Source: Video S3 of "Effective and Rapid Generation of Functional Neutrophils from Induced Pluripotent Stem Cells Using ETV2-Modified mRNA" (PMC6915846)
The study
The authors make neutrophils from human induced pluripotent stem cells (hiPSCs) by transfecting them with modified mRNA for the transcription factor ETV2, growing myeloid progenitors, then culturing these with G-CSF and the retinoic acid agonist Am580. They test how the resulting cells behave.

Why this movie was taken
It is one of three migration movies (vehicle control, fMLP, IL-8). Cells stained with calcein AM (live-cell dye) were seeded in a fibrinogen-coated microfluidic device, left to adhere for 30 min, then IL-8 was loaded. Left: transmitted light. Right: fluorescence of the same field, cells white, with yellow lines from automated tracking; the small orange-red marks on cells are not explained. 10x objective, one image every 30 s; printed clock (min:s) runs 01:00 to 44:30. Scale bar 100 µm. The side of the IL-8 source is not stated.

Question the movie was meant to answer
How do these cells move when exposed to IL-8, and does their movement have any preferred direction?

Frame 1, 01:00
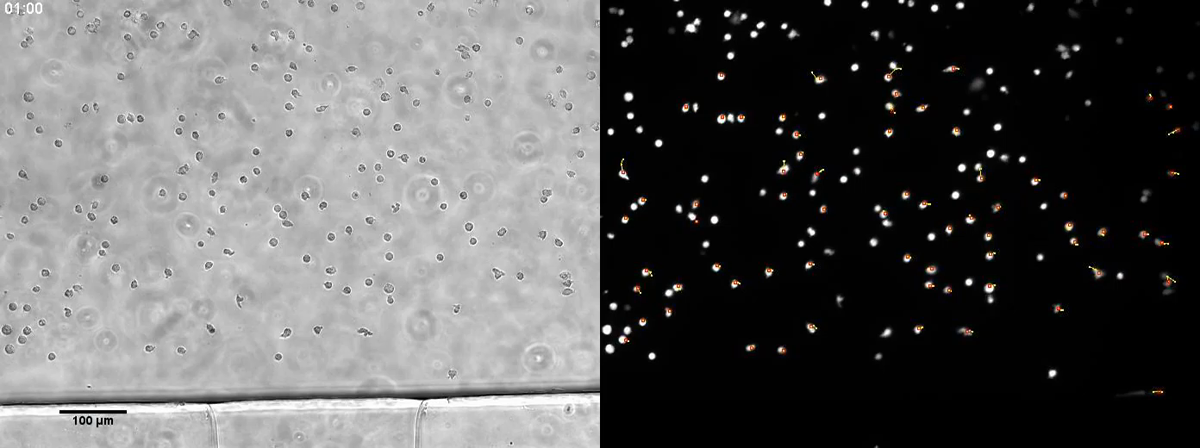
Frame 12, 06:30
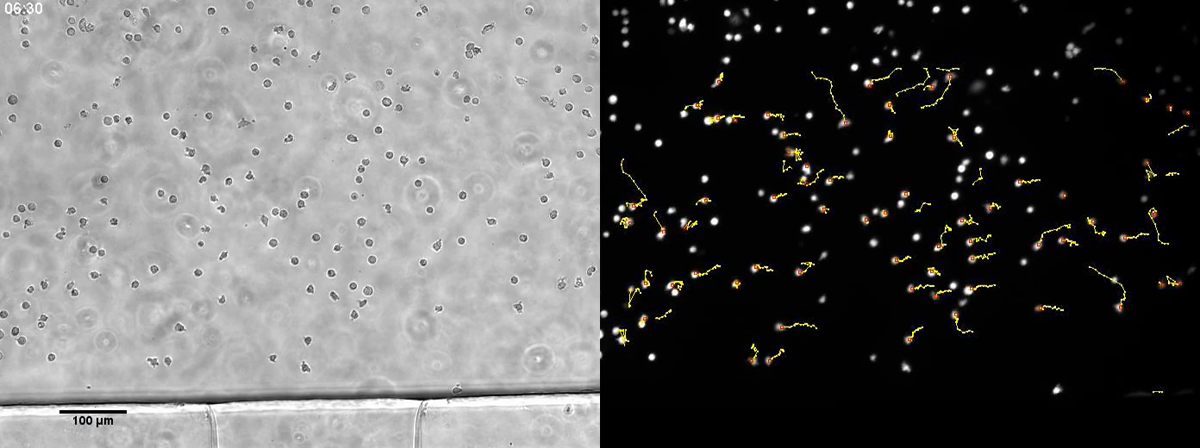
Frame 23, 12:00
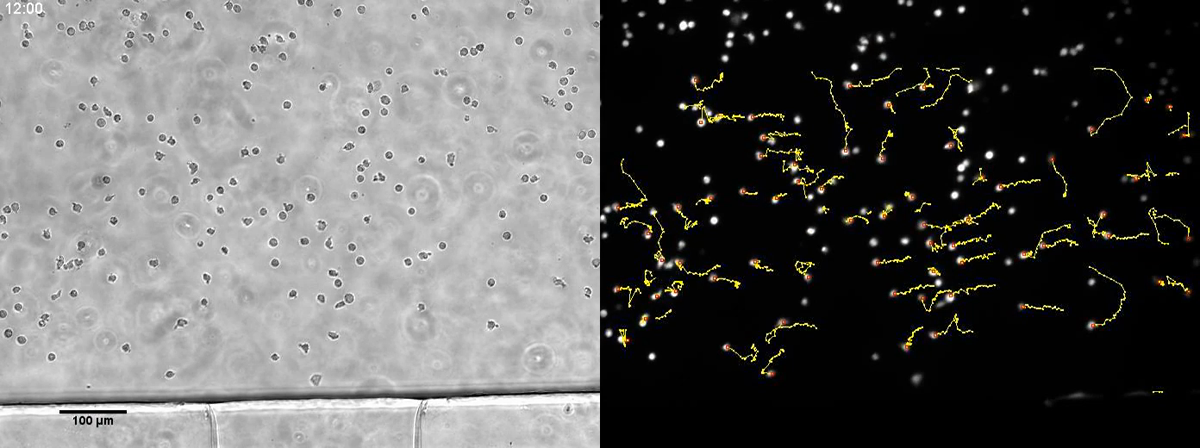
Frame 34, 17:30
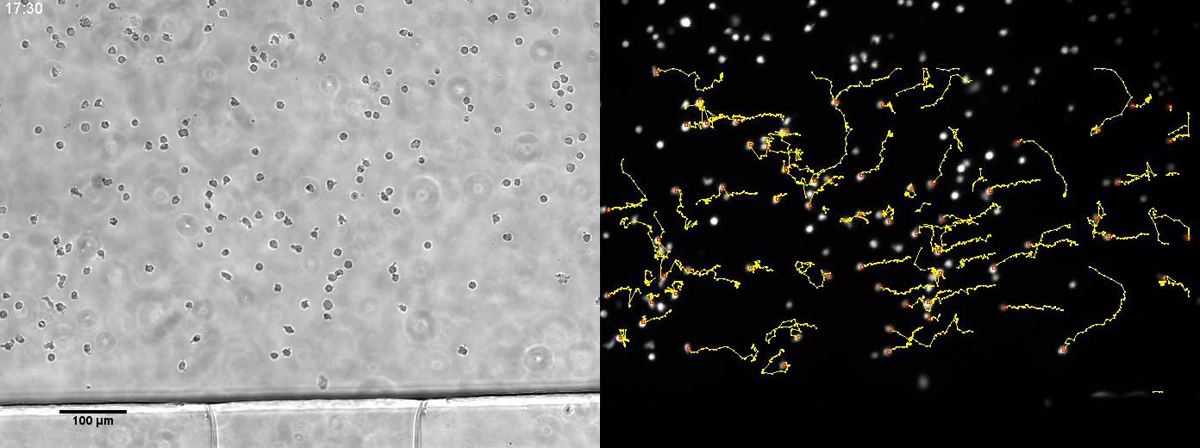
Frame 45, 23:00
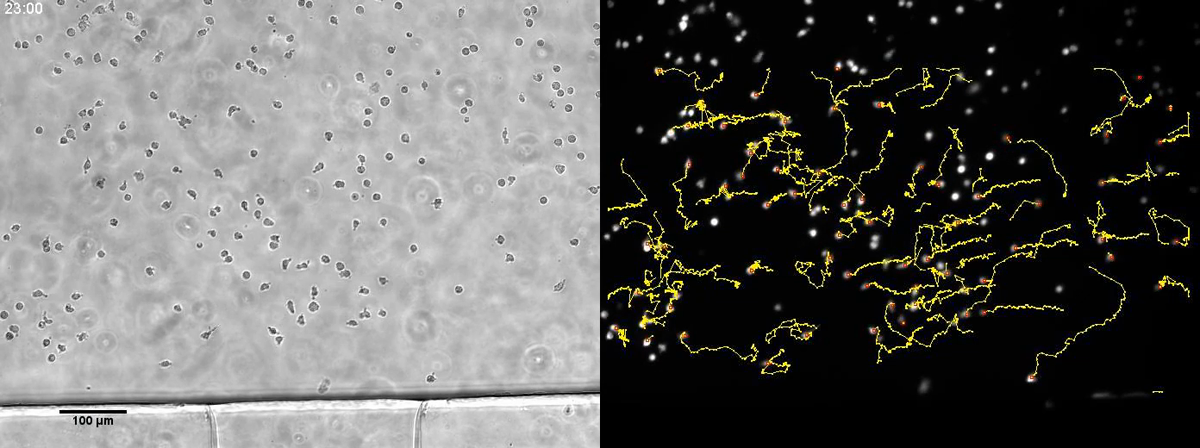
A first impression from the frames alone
A dim cell glides left almost straight for about 38 min, slowing as it goes, and may report a decaying drift. Seen: this cell shifts left roughly 110-120 µm in total with little sideways wander. By eye it covers about 50 µm in the first 11 min, about 40 µm in the next 11, and under 20 µm in the 10 after that. It looks irregular early and more compact later. Its slowdown runs alongside the fading of the population's leftward bias. Inference: it may be a weakly held cell pushed by residual flow that decays, which would offer a non-chemotactic source for part of the early heading. A weakly motile cell reading a fading gradient would look similar. Many fixed neighbours argue against strong flow but not against flow acting on loosely adherent cells.

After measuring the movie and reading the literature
Round cells slide one way in IL-8 chamber
One irregular cell moved about 123 µm left, and in the first 5.5 minutes 19 of 39 round cells in the same field also moved, all leftward at about 4 µm/min, which may be slow fluid drift rather than crawling toward IL-8, though no test of flow was possible.

No direct test of flow was possible: there are no beads, and my searches for floating cells and drifting debris failed validation. What follows is therefore a pattern with an inferred cause.

The cell is real and its journey is close to what the first reader described. It moved 123 µm left and 9 µm sideways over frames 1-78, covering 54, 41 and 18 µm in successive blocks of about 11 minutes. Three points change. It is not especially dim: it starts at the 36th percentile and fades about as other motile cells do. It does not decay smoothly: it holds near -5 to -4 µm/min, slows, stops with a slight step right at about frames 50-56, then goes left again at -3.4. And it is not an inert body: its protrusions change early, it rounds up, and becomes irregular again. On its own it cannot tell drift from crawling.

Its neighbours say more. In frames 1-12, 19 of 39 consistently round cells moved, and 19 of 19 went left at 4.4 ± 1.1 µm/min; the others stayed essentially put. Polarised movers were also biased left, 33 of 44, but scattered. Close-ups of four round movers show sliding for about 13 minutes with little polarising. The focal cell's early speed and smoothness match them. In the fMLP movie 29 of 29 round movers went right; in the vehicle movie 2 of 16 round cells moved, neither left. Each condition is one movie.

Slow fluid motion carrying loosely held cells would account for this, and I put it at 55-60% for the round cells and 45-50% for this cell. Much speaks against a single decaying current. Static cells show no shift. Leftward cells stop at different times and share no step fluctuations with the focal cell. Some later round movers went right, and vehicle cells leaned left late. Speed did not fall toward the wall. One neighbour and the wall cells moved the other way. Motile cells kept their speed while losing heading. Active migration up an early gradient is a strong rival.

The paper calls the movie chemotaxis. Its Fig 4A draws IL-8 tracks leaning left and fMLP tracks leaning right, without comment in the passages read. Concern about flow in such chambers is established; only the counts are new. Beads, fixed cells or the device's flow record would settle it. The device paper was not found.

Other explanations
1. Active crawling up an early gradient directed leftward, with later loss of direction: 30-35% for the round cells, about 45% for the focal cell. For: no early bias in vehicle (vx 0.17, -0.08); focal protrusions; speed kept while heading is lost. Against: cells that stay round share speed and heading. The vehicle movie does not separate this from flow that differs between loadings. Untested: direction of the IL-8 source.
2. Flow-guided active crawling: about 10%. For: polarised cells share a weaker left bias (33 of 44). Against: flow is unmeasured.
3. Stage or registration drift: below 2%; static cells and background do not move.
4. Tracker or identity switch: below 3%; the focal cell is visible in transmitted light through frame 78. Automatic positions after about frame 78 are not trusted.
5. Random persistence: below 10%; 47 of 143 cells had vx < -3 and 2 of 143 had vx > 3.

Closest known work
Nearest opened: PMC7231302 (passages), flow-free gradient chambers for Jurkat cells. Same: it warns that fluid flow in chemotaxis devices shears cells and distorts ligand distribution, and that pump noise can cause pressure imbalance. Different: another cell and device; no one-way sliding of round cells in the passages read. Left as new: only the counts here (19/19 left in IL-8, 29/29 right in fMLP, 0 leftward of 16 in vehicle) in this paper's movies.
PMC6915846 (source, opened): same movies, read as chemotaxis.
PMC8415421 (opened, passages): Dictyostelium migrating against shear flow; cites passive steering of T cells. Different: known applied flow and active response.
PMC10651737 (title and opening only): upstream leukocyte migration.
PMC6722731, PMC3118187 (titles and openings only): passive and stable-gradient chambers.
Yamahashi 2015, the device paper, was not found, so device flow and gradient direction are unchecked.

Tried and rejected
- Transmitted-light tracker: locked onto a static ring from about frame 37; discarded.
- First combined shape and tracking script: returned nothing; rewritten.
- Floating-cell search: 1 hit, but recall on injected blobs was 15%, so uninformative.
- Non-fluorescent specks as natural beads: mixed directions (more leftward in IL-8, more rightward early in fMLP), contaminated by cell edges, not validated; not used.
- Mover speed against height or x in the IL-8 field: no significant trend (p 0.14, 0.29).
- Solidity against speed: no relation in IL-8 (-0.11, p 0.17), negative in fMLP (-0.43) and vehicle (-0.42); consistent with fast round cells in IL-8 but not specific to flow.
- Shared decay curve among leftward movers: not found.
- One listed round mover (287,78) was mistracked in the close-up, so round counts may be off by one or a few.

